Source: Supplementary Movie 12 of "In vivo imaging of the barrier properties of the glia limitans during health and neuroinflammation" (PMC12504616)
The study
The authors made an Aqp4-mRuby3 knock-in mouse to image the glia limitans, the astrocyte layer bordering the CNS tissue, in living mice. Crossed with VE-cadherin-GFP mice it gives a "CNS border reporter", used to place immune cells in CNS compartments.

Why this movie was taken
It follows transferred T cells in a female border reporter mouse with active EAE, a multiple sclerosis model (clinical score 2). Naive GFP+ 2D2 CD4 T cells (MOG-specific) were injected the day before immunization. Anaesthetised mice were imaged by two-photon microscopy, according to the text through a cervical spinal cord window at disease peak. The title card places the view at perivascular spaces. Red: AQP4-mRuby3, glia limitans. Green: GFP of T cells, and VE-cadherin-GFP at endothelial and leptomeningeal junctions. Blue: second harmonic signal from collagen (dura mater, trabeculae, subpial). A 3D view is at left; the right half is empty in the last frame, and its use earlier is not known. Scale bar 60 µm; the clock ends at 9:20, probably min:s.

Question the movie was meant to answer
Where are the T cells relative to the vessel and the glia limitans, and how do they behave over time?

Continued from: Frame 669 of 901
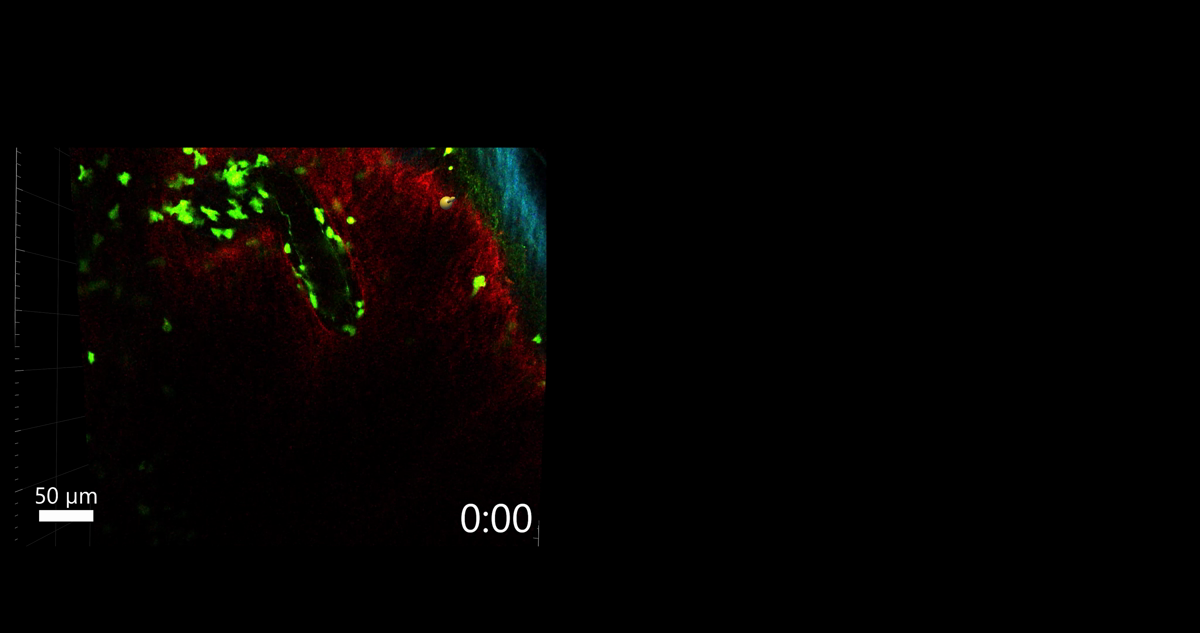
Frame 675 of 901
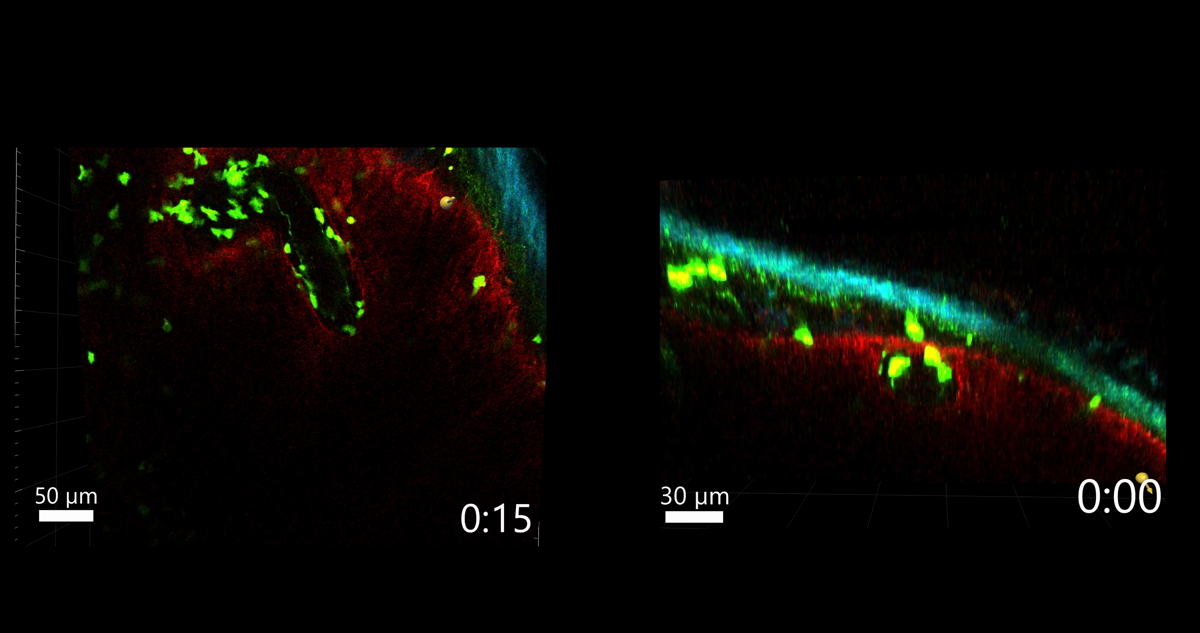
The T cells have not yet been tested for movement: the clock reaches 0:15, but every cell at the vessel mouth and along the sheath keeps exactly the same outline. This is probably the first volume held on screen, not arrest. Even real crawling would show little, since T cells in the spinal subarachnoid space at EAE peak averaged about 4–5 µm/min (PMC6813462), or roughly 1 µm in 15 s.

A second view, still at 0:00, cuts through the depth and makes the compartments clearer. Below the dural collagen and VE-cadherin mesh, T cells occupy a subarachnoid space that narrows along the cord. Just beneath the surface glia limitans, AQP4 partly rings a vessel in a profile about 40 µm wide, with about three T cells inside that ring, around a dark centre. This supports a perivascular position, although a thin GFP line outside one cell leaves its side of the endothelium uncertain.

Another T cell sits directly above, outside the surface glia limitans; no crossing is seen. The emptier deep side may reflect lost signal.

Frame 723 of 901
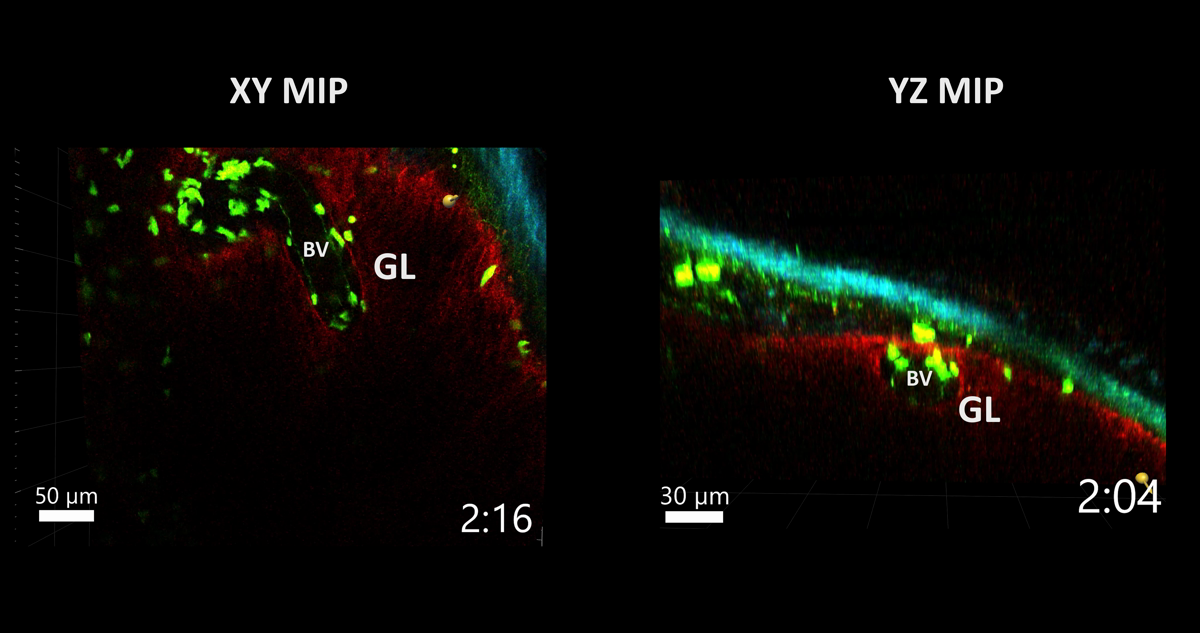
The T cells are crawling while the border stays still. The labels now confirm the blood vessel (BV) and glia limitans (GL), and both hold position as T cells around them shift and change shape, so tissue drift cannot explain it. The volume renews only about once a minute.

By about 2:16, the T cells at the vessel mouth have rearranged and lengthened, and those along the sheath have redistributed but mostly remain between VE-cadherin seam and AQP4 line. This suggests amoeboid patrolling, perhaps with brief checks of antigen-presenting cells. One T cell now stands out on the sheath's wall beside the fixed round body: it comes into view just outside the inner AQP4 line and then shifts about 8 µm along it. The AQP4 line is double there, so the cell may lie in the wall, in another depth of the curved sheath or just inside the parenchyma.

In the depth view, one T cell profile near the cord surface is replaced by another about 18 µm away in a single renewal. If it is one cell, it moved well above the 4–5 µm/min average reported for the spinal subarachnoid space (PMC6813462); two different cells are as likely.

The T cell within the surface AQP4 layer elongates and moves about 10 µm toward the cord's outer edge, whereas the round body stays put. No crossing is resolved; cells leaving a section may only change depth.

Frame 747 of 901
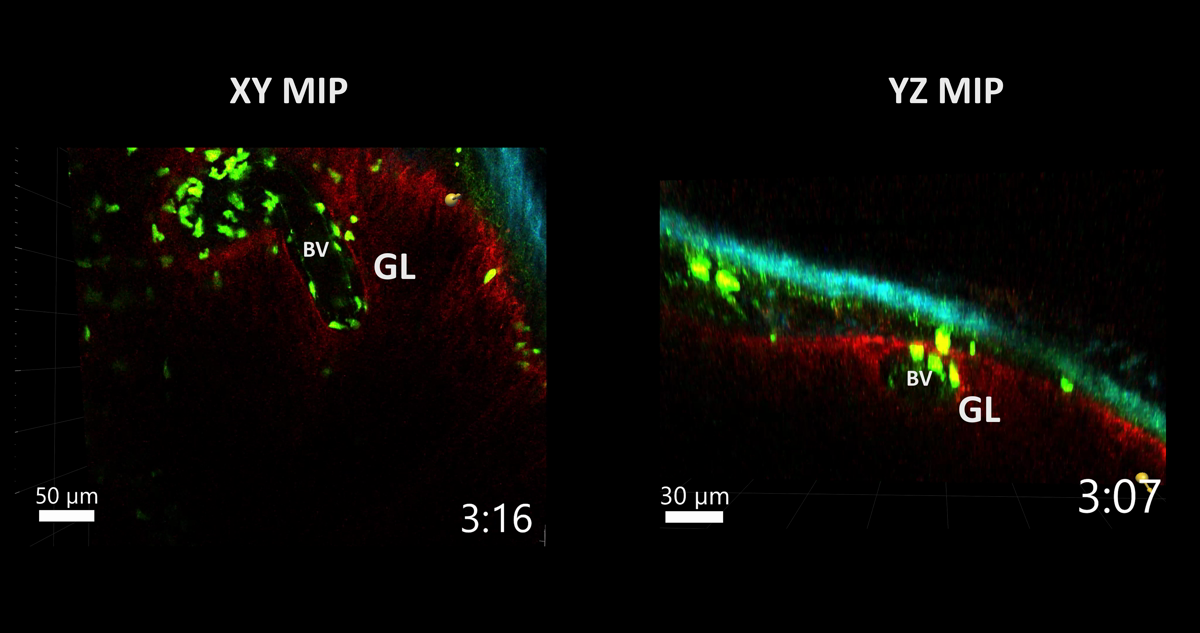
The T cells keep crawling within the border compartments while the vessel and glia limitans hold still, which supports local patrolling rather than drift. The T cells at the vessel mouth change from a partly merged, elongated mass into more separate, compact bodies. Brief contacts that form and break, perhaps with unlabelled antigen-presenting cells, would do this, though crowding in projection could too. Along the sheath they redistribute lengthwise, and one lies flattened where the vessel probably bends out of the section. The T cell on the outer side of the sheath's AQP4 line stays there.

In the depth view, the T cell above the vessel and one inside the AQP4 ring join at about 2:09 into a bridge across the surface AQP4 line. A volume later they have mostly parted; the upper one is about 10 µm to the side, tall and narrow, with its lower end at the line. Two cells touching through an opening, overlap within the section, or a partial crossing could all look like this.

A compact T cell also sharpens in the tissue wedge between the surface glia limitans and the vessel's sheath, outside both AQP4 layers, near the position of the deeper T cell seen there at 0:00. The round body beyond the sheath remains in place, and the T cell within the surface AQP4 layer shortens and edges outward. Steps about a minute apart are too coarse to trace every cell.

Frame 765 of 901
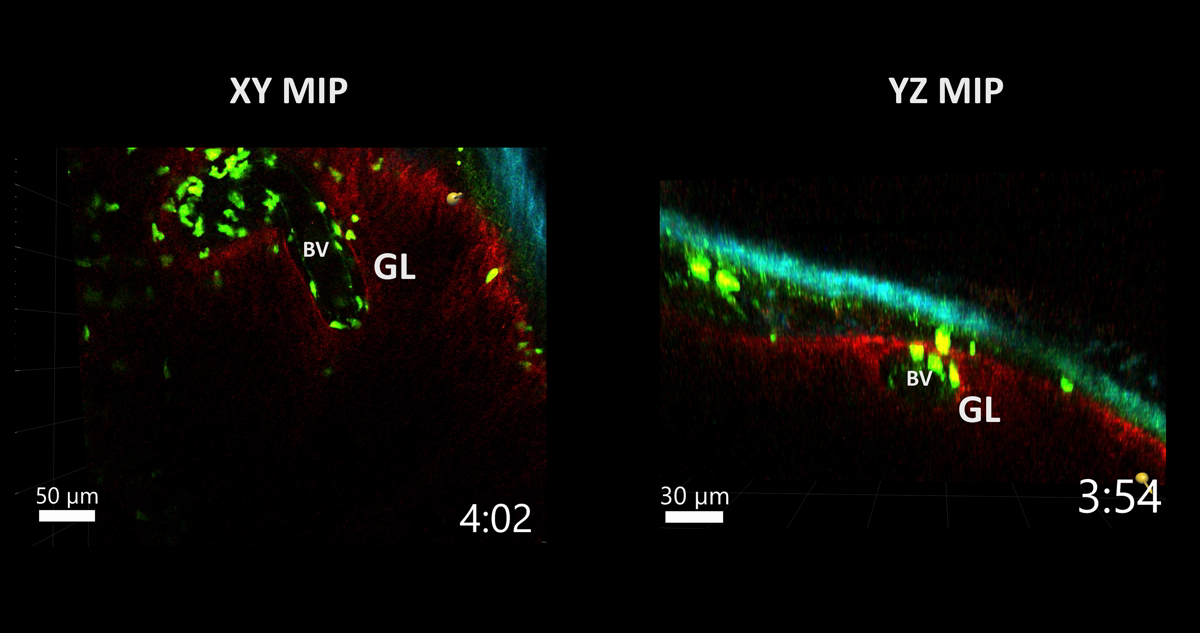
The T cells, vessel and glia limitans show no new change: from 3:16 to 4:02 every cell at the vessel mouth, along the sheath and in the depth view keeps its outline. This is the last volume held until the next one arrives, so the T cells cannot be called arrested, and the tall T cell touching the surface glia limitans has not been seen to cross.

The held picture does fix the starting positions for the next step. Most T cells around the vessel lie between the VE-cadherin seam and the AQP4 line. One sits on the outer side of that line, close to the round body, and another lies in the tissue wedge between the sheath and the cord surface. The flattened T cell at the far end of the sheath lies where the vessel probably bends away.

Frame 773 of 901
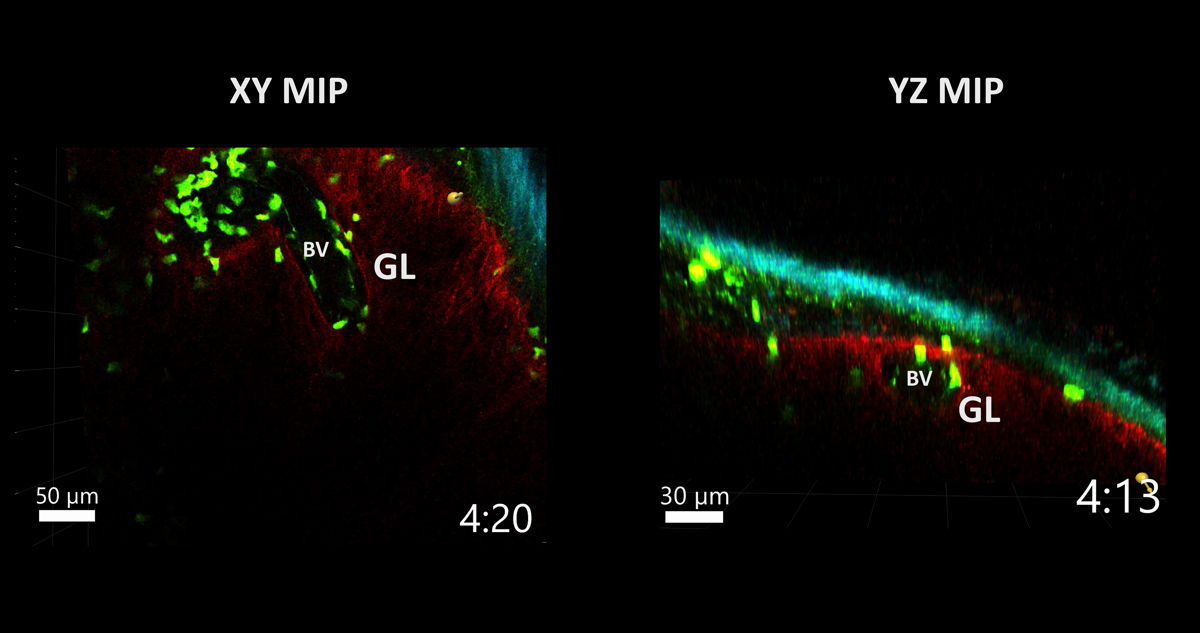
The T cells make another round of rearrangements while the vessel, collagen and glia limitans hold position, so patrolling continues. At the vessel mouth the T cells draw into a more merged mass, and along the sheath one lengthens parallel to the wall, still inside the AQP4 line. The T cell on the outer side of that line tapers to a point against it. The one in the surface AQP4 layer is reduced to a thin sliver at the layer's outer edge; it may have moved out toward the subarachnoid space or left the section in depth. The round body beyond the sheath stays put.

The T cell in the tissue wedge grows larger in section and has moved about 7 µm away from the cord surface, parallel to the vessel, as a cell crawling in the parenchyma would. In the depth view, one of two newly visible dim bodies lies at a similar distance outside the vessel's AQP4 ring, about 12 µm, and is probably the same T cell.

Elsewhere in that view, the tall T cell above the vessel shortens without visibly entering the cord, more like brief probing or leaving the section than crossing. One of the three T cells around the vessel is lost from view. Away from the vessel, a T cell overlaps the surface AQP4 line with its lower end beneath it. That could be early entry, but blur along depth could produce the same overlap.

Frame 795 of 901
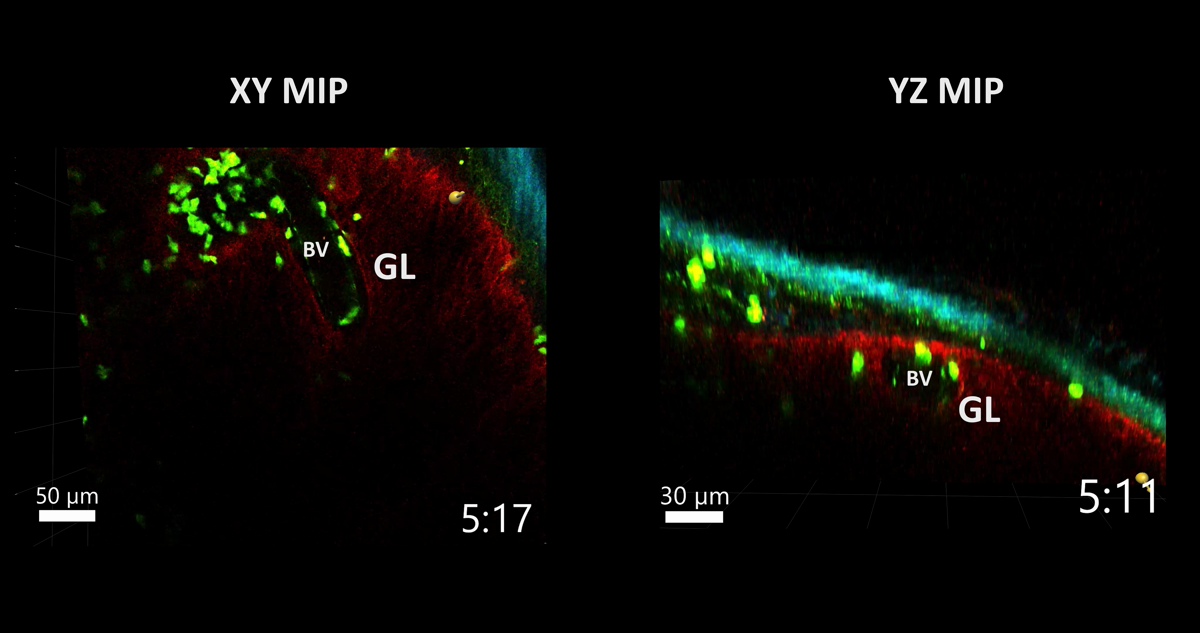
The T cells make one more crawling step, a single new volume about a minute after the last, while the vessel and glia limitans stay nearly fixed. Beside the vessel in the depth view, a bright T cell now lies below the surface glia limitans and about 12 µm outside the vessel's AQP4 ring, where a dim body had been. In the other view, the T cell in the tissue wedge lies at the same distance outside the sheath and has moved about 5 µm farther inward. Two perpendicular views therefore agree on a motile T cell beyond both AQP4 layers. This is strong support for a parenchymal position, though a small vessel's perivascular space remains possible and its crossing was not seen.

The T cell that overlapped the surface AQP4 line is gone from the depth view, with no obvious successor beneath it and a broader T cell body in the subarachnoid space above. It may have pulled back or simply left the section, since a T cell persists at that AQP4 edge in the other view.

The T cell just above the vessel disappears and two remain near its wall. One T cell broadens across the vessel's end, another leaves the wall, and the one outside the sheath's AQP4 line thins to a sliver along it. The group at the mouth separates slightly. The round body beyond the sheath has not moved.

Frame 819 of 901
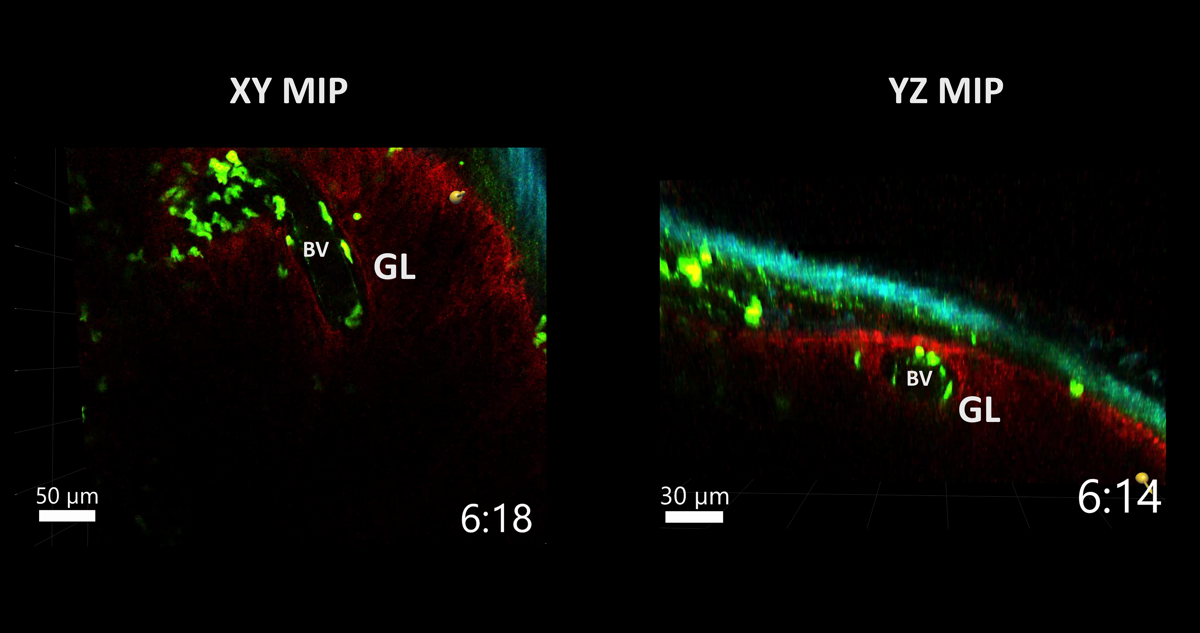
The T cells take one more crawling step within the border compartments, and those around the vessel now fit its wall more clearly. In the depth view, the T cell beside the vessel slides about 11 µm deeper along the wall and thins into a crescent, while the one at the top gives way to two or three small, touching profiles. The crescent lies about 3 µm outside a VE-cadherin seam that holds its place from volume to volume, and inside the AQP4 ring. That puts this cell in the perivascular space rather than on the luminal face.

The T cell in the tissue wedge moves about another 11 µm away from the cord surface, parallel to the vessel, so its fading to a sliver in the depth view means it crawled out of that section, not back across the AQP4 layer. Since about 3:13 it has travelled roughly 24 µm, near 8 µm/min, while keeping outside the sheath.

Along the sheath, an elongated T cell newly appears against one wall, and the one across the vessel's end becomes compact. The sliver on the outer side of the AQP4 line is gone, and whether it went inward, outward or out of depth is unknown. The group at the mouth merges again, fitting repeated short contacts. The round body beyond the sheath still holds its place, unlike these moving cells.

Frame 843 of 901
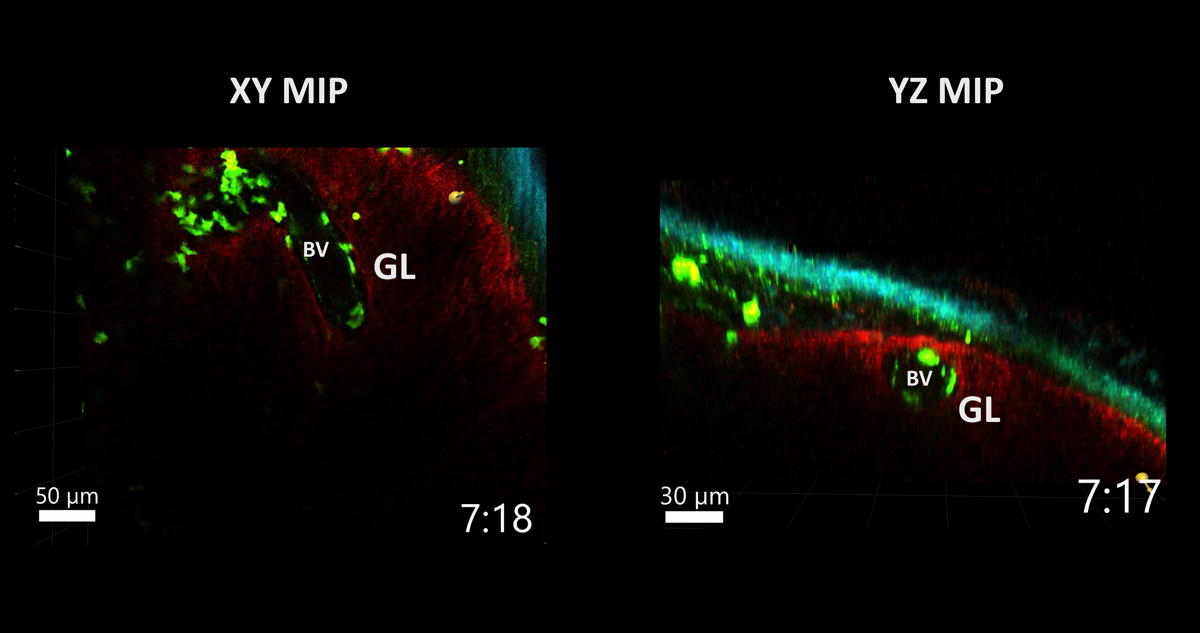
The T cells around the vessel rearrange again in a single new volume near the end of this minute, and they still keep between the dark lumen and the AQP4 ring. In the depth view, the small touching profiles at the top give way to one rounder, larger body, and a dim body appears beneath the lumen. The crescent lengthens from about 10 to 14 µm and sits slightly higher, still outside the VE-cadherin seam. T cells are probably circling or passing lengthwise through this narrow space, though identities cannot be followed across the step.

The T cell in the tissue wedge leaves the depth view and fades in the other, where only a dim body remains about 10 µm farther along the same path. It is probably moving out of the section, deeper into the cord, but it can no longer be followed. A bright T cell farther along the cord surface also leaves the depth view, while a small body appears at the surface AQP4 edge, with no crossing resolved.

The group at the mouth merges partly, and a wall-hugging T cell shrinks from view. The round body beyond the sheath remains nearly identical, smooth and only about 8 µm across. It is a poor case for a parenchymal T cell and could be a rounded, dying cell or debris.

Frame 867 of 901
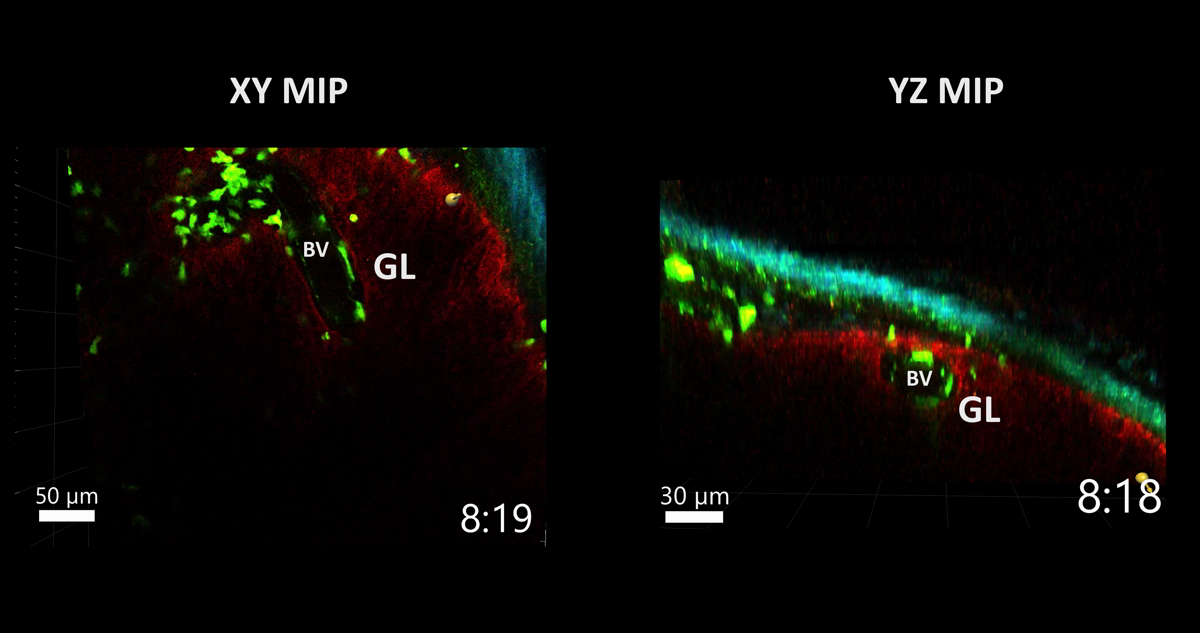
The T cells take another crawling step in the volume that arrives between 8:07 and 8:19, still mainly within the border spaces. At the vessel mouth, the partly merged mass resolves into more separate, compact bodies. Along the vessel wall inside the AQP4 line, GFP now forms one strip about 38 µm long where two separate T cells had been; this is long for a single T cell, so two are probably lined up end to end in the narrow space. The cell across the vessel's end gives way to a smaller body at its corner, and a small two-lobed body appears at the AQP4 line near that end. Some of this turnover may be a slight depth shift, because the AQP4 texture also changes.

In the depth view, T cells around the lumen change outline again but stay inside the AQP4 ring. A narrow body appears at the surface glia limitans just above, resembling the earlier tall cell; it could be probing, but no passage is resolved. Small dim bodies appear outside the ring on the side opposite the T cell that crawled through the tissue wedge, so they are not its return, and their compartment is unknown. The faint streak beneath the vessel is probably depth blur, not a T cell invading. The round body beyond the sheath remains fixed.

